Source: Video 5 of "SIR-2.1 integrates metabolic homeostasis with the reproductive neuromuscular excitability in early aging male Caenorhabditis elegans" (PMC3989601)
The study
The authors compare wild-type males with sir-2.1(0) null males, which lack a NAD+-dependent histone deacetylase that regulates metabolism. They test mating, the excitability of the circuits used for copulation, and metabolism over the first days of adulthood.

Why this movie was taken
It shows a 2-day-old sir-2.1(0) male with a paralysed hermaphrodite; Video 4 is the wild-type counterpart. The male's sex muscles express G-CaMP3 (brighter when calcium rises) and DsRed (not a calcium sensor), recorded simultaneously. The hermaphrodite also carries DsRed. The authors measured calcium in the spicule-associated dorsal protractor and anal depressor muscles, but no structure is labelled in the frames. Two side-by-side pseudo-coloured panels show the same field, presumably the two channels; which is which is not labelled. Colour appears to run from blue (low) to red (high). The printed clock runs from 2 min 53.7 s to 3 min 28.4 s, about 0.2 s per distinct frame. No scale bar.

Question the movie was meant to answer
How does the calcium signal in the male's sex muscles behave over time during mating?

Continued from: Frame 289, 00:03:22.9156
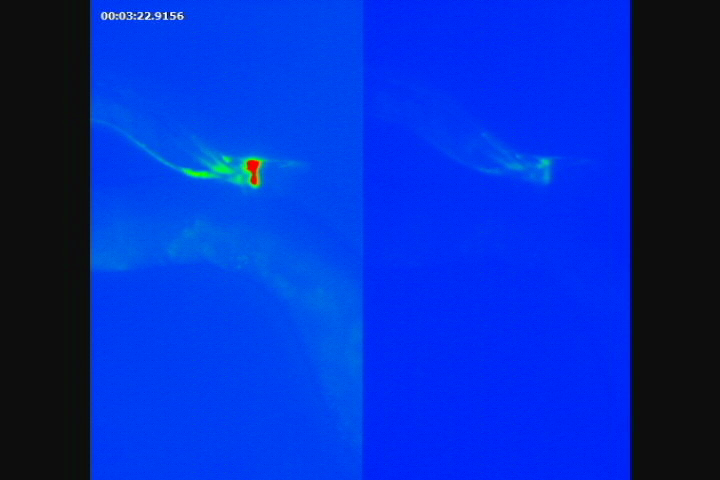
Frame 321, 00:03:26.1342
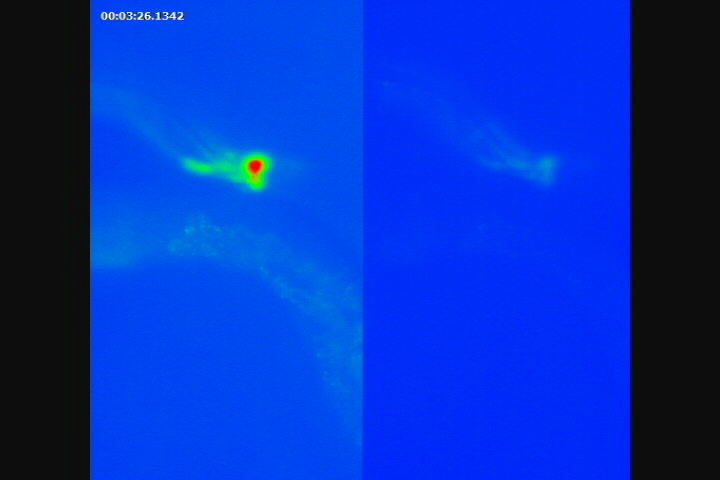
The compact muscle probably keeps its calcium high, extending the plateau to about 22 s with no sign of switching off. Its saturated area shrinks between 3:23.9 and 3:24.5, but the male's muscles blur in both panels as the granules in his partner's body sharpen. The focus therefore moved toward the partner, and the shrinkage is not evidence of relaxation. Summed over the blurred spot, its G-CaMP3 signal actually increases while DsRed rises less, as expected if the sharp peak had been cut off by the display limit.

The blur brings the lower lobe below that limit, and its signal then stays nearly level until 3:26.1. That argues against large, slow calcium swings hidden by saturation, though rapid prods could still merge into it. Maintained circuit drive or slow calcium clearance remain the likely causes.

The tail barely shifts relative to the partner's granules, so the slide has not resumed. The dim zone between muscles and granules is the partner's own unlabelled flank: her outer edge runs close under the compact end, while a real gap opens only beneath the arched body farther forward. Tail contact is therefore plausible, though vulval contact is not shown.

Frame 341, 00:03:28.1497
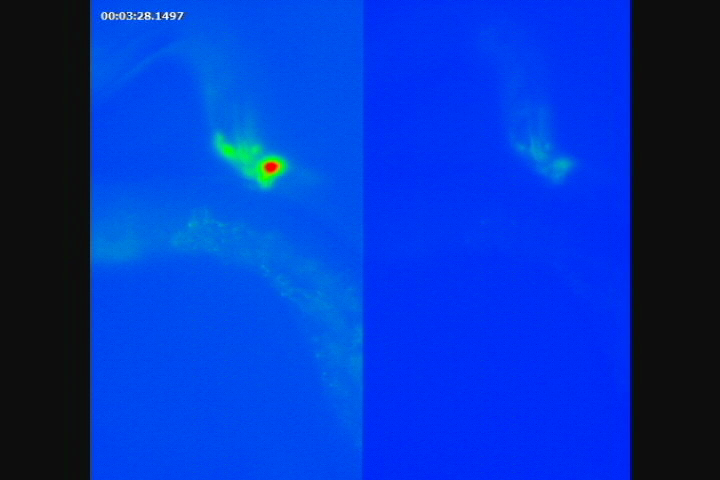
The male tightens his arch into a steep bend while his spicule-associated muscles appear to lose some of their calcium signal. The body in front of the tail moves slowly until about 3:27.1, then swings up and away from the partner, forming a tight arch by 3:28.1. The partner's granules stay in place, so this is active male movement, probably body-wall bending, perhaps helped by the diagonal muscles. The compact end slides only a little toward the tail tip and stays close to the partner's edge, so the tail pivots more than it leaves. An arched posture accompanies prodding and insertion in other C. elegans work (PMC3499252), so the bend does not by itself signal withdrawal.

The compact end remains the brightest muscle, but its G-CaMP3 signal falls by about 15% as its DsRed signal rises by about a quarter. The ratio drops by roughly a third, beginning near 3:26.6, the first clear decline there since activation. Part may be artefact, because bending compacts the tissue and brings other muscle into the spot. The strip rotates and draws nearer; this could be contraction, but tilt would look the same. The excitation near 24 s is thus still high but probably easing, with no spicule or vulva visible to say why.

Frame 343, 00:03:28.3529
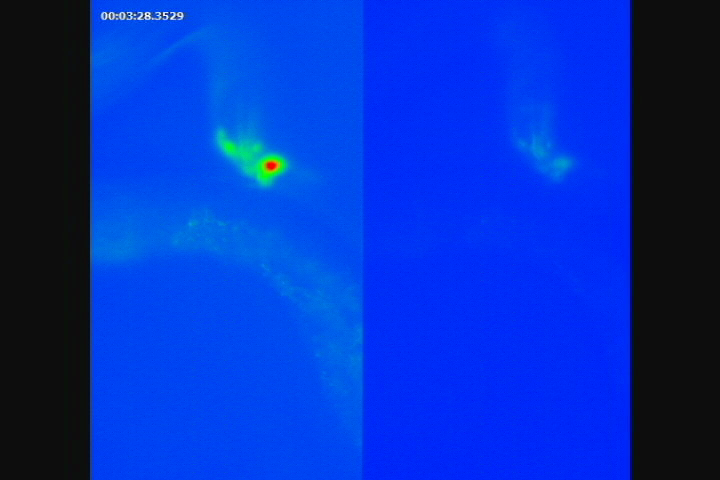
The male is still tightening the bend in front of his tail, while the compact muscle stays bright at its newly reduced calcium level. The arched body shifts farther toward the tail and its crest sharpens, yet the compact end and the partner's granules hardly move. Body-wall muscles are therefore probably still shortening in front of a tail that has almost stopped pivoting. The strip does not visibly shorten further, so there is no new evidence of spicule-muscle contraction.

The compact end's saturated area shrinks slightly in the G-CaMP3 panel, but DsRed and the background also dim, so their ratio hardly changes in this 0.2 s and focus or illumination explains the step. Calcium has thus been raised for about 24.5 s without returning to its starting level. Whether the easing of the last two seconds continues into relaxation cannot be told from here. His fan and spicules are not resolved, and the compact end still lies beside the partner's edge, so contact may persist.

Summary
In C. elegans generally, neurons of the male tail sense the vulva and excite the protractors and anal depressor; calcium then triggers contraction that prods and extends the spicules. From 2:53.7 to about 3:03.4 the male slid back and forth along his partner, with fast strokes near 2:59.2 and 3:02.8. His labelled muscles stayed near a moderate starting G-CaMP3 level. By 3:03.8–3:03.99 the compact muscle at the tail end and the oblique bands had at least doubled relative to DsRed. The first panel is therefore G-CaMP3. The long strokes stopped, and the tail slipped slightly toward his head and then mostly held its place. The compact end stayed at the top of the display for over 20 s, while the strip lost more than half of its rise by about 3:12. The male arched from about 3:21 and bent steeply at 3:27–3:28, when the compact end's ratio to DsRed fell by roughly a third. Neither clear muscle shortening nor spicule insertion was visible.

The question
The movie answers much of it. Sex-muscle calcium ran at a moderate level during the sliding (frame 3:01.17), rose within about half a second, and then stayed raised without returning to baseline (3:07.42, 3:20.49). The strip declined early; the compact end probably began to ease only in the last two seconds (3:28.15).

The compact end is clipped by the display, so the size of its rise is a minimum, and 0.2 s sampling would merge 7–11 Hz prods (PMC3499252) into a plateau. No muscle is labelled, so protractor and anal depressor cannot be separated. The wild-type counterpart, Video 4, also shows a rise in under a second and a signal still more than doubled relative to DsRed some 17 s later. Persistence alone therefore does not distinguish the mutant. Display scales differ, and one animal of each kind cannot show an effect of losing SIR-2.1.

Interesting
First, the labelled muscles part ways after a shared onset: the strip relaxes toward baseline, the oblique bands settle at an intermediate level and the compact end stays high. Drive or calcium clearance probably differs between muscles, though tilt contributes. Confidence is moderate for the difference and low for the cause. Single-muscle promoters with an unsaturated sensor would test it.

Second, calcium stays high through a small slide and an arched posture, and eases only as the bend steepens. In other work arching accompanies prodding and insertion (PMC3499252), so this may be continued effort at one site. Confidence is low. A vulval marker with brightfield view of the spicules would settle it.

Third, the bright cluster beyond the partner moved opposite to the tail step by step until it left view. That fits the male's own head, with his curled body sliding along its axis, better than vulval muscle of a DsRed-only partner. Confidence is moderate; a second male or other animal is not excluded. A wider field showing the whole male would decide.

